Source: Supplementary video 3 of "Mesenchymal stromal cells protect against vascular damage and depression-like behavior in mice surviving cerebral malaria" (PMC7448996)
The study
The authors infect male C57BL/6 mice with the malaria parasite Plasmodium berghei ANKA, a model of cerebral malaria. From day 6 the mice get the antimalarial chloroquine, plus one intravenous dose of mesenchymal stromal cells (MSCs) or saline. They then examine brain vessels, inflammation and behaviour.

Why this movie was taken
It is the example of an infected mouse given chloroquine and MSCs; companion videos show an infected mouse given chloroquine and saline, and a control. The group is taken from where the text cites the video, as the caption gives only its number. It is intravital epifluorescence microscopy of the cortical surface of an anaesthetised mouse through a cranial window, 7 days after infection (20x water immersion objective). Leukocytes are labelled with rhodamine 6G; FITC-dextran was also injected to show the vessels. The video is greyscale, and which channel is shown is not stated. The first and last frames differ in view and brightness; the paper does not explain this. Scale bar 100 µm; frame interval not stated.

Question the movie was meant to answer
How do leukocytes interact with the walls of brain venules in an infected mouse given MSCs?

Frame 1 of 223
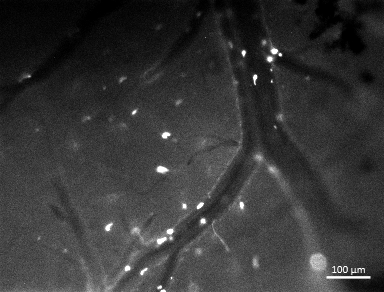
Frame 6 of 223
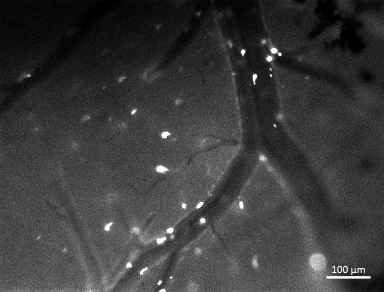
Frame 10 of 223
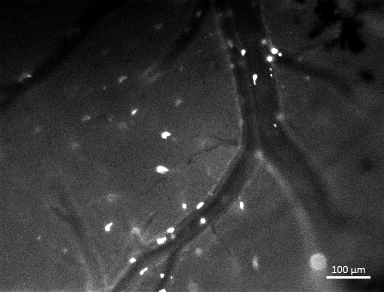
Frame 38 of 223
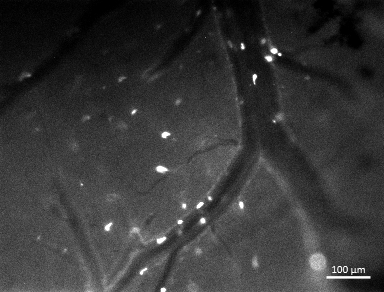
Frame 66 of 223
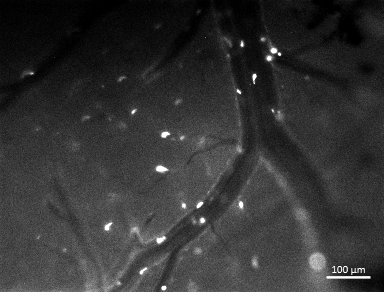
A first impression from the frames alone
A dim leukocyte creeps continuously along the branch and slows fourfold beside an adherent cell. The notes did not follow this cell. A faint, soft-edged body lies just downstream of the lower bright group in frame 1. It can be matched in nearly every sampled close-up (1, 10, 20, 26, 32, 38, 51, 66, 108, 121, 140, 157), always further toward the trunk. The total is roughly 150 µm in 156 frames, about 1 µm per frame, well below the 5-8 µm per frame of rollers on the same wall. The pace is uneven: about 40 µm in frames 20-51, only about 12 µm in frames 66-108 while next to the bright rounded cell, then about 70 µm in frames 108-157 after passing around it. Inference: the slow, persistent travel resembles integrin-dependent intraluminal crawling, as described for patrolling monocytes and T cells, more than selectin rolling. The slowing may be cell-cell contact, a local adhesive patch or a low-shear wake. If real, this is a third kind of wall interaction besides rolling and arrest, and a rolling/adherent count would misclassify it. Weak points: the cell is dim, focus drifted in frames 70-94, and more than one cell could be linked.

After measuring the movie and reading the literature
Slow-rolling white blood cell pauses beside stuck one
One faint white blood cell really does inch about 150 µm along a mouse brain vein, with its longest pause beside a stuck cell that it then swings around, but its stop-and-go motion and probable speed fit ordinary slow rolling better than crawling or a third kind of attachment.

A leukocyte on an inflamed venule can roll, slow, pause, stick or crawl. The first reader proposed that one dim cell crawls and is slowed by an adherent neighbour. What would decide between crawling and rolling, a known frame interval and a selectin or integrin block, is missing, so the mechanism stays untested.

The track is real, for one cell. A registered kymograph shows one unbroken ridge from frame 1 to 157. The cell covers about 150 µm: 1.37 µm/frame in frames 20-51, 0.35 in 66-108 and 1.34 in 108-157, the fourfold slowing described. A seed-free check confirms that it then swings from about 180° to 57° round the bright cell, at 12-14 µm in frames 106-118, and leaves downstream. This looks like contact, but the cells are barely resolved and depth is unknown.

The interpretation is not supported. Only 1 of the cell's 3 slow runs is beside that bright cell, though it is the longest; the others lie 80 and 65 µm away. The cell also makes forward jumps of 8-9 µm in one frame. One other cell, on the opposite wall, creeps at 0.79 µm/frame, then 1.97, then 5.42, so creeping and rolling can be phases of one cell. I tracked only that one through the change. In the saline-treated infected mouse wall cells also park, creep and release, seen but not counted. The control movie resolves no tracks.

Speed is the best discriminator and rests on inference. Narrow oscillations of 2-6 frames occur in all three movies. If they are breathing or heartbeat, the cell moves at about 5-20 µm/s, like published slow rolling at 4.7-6.3 µm/s in this infection. Aliasing is not excluded. I put slow rolling with pauses at 70% and crawling at 15%.

Whether the adherent cell causes its pause is open. One more cell parks 20-23 µm upstream of it for 27 frames. A faint body seems to pass without a comparable pause, but I could not hold it with a tracker. An adhesive patch, narrowing or low-shear wake would look the same.

The source paper counts rolling and adherent cells only. Under its definitions this cell is rolling, not adherent, so the claimed misclassification does not follow. Slow rolling in this model is known (PMC4102563). What is left is one attractive event, needing many passages at a known frame interval, against matched empty wall.

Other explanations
1. Integrin-dependent crawling (patrolling monocyte or T cell). For: persistence, long pause, hugging. Against: probable speed, one-frame jumps, and one neighbour that passes from creep to roll. Untested by blocking. About 15%.
2. Contact with the adherent cell causes that one pause. For: 12-17 µm separation and a swing of about 120° round it, confirmed without seeds; a second cell arrives at frame 130 and stays parked 20-23 µm upstream to the end, 27 frames; in the kymograph one wall cell waits just upstream of the upper adherent cell in frames 102-111. Against: 2 of the tracked cell's 3 slow runs are far from it; in the kymograph a faint body passes the site in frames 26-40 at about 1.5 µm/frame, although a follower failed to hold that body, so this counter-example is weak. About 40%.
3. Adhesive patch, branch narrowing or low-shear wake at that place. Cannot be separated from 2. About 45% as the cause of that pause.
4. Several cells linked as one: ridge continuous. About 3%.
5. Focus drift creates the slowing: drift spans 70-94, slowing runs from about 59 to 106. About 4%; it does blur positions in that stretch.

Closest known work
PMC4102563 (opened), the nearest: two-photon imaging in the same P. berghei ANKA model; monocyte rolling slows from 22.9 to 6.3 µm/s as disease progresses, 4.7 µm/s in severely inflamed venules. Same: slow rolling in brain venules of this infection. Differs: myeloid reporter, no chloroquine or MSCs, no path round an adherent cell in the passages I read. 
PMC3919751 (opened): rolling at 4.6-7.3 µm/s after LPS in mesenteric veins; E-selectin discussed as the cause. 
PMC5332504 (opened): crawling CX3CR1-GFP monocytes in spinal cord vessels in EAE; the crawling alternative, not malaria. 
PMC3603207 (opened): neutrophil crawling scored in µm/min, rolling at 55-64 µm/s. 
Left as new: only one example of a cell swinging round an adherent one; searches on cell-cell interaction found no direct match in titles and abstracts, which is weak evidence of absence.

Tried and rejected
Linking of several cells: rejected. Drift or splicing: shifts about 1 px, no duplicate frames, field changes only after frame 157. Focus drift as sole cause: slowing outlasts it. Slow only beside the bright cell: rejected, 3 slow runs, 1 beside it. Seed bias in the swing: tested without seeds and it persists. Following the faint second body: failed, it was lost and the follower jumped to the tracked cell. Control movie as a negative: not usable. First registration script failed and was rerun.

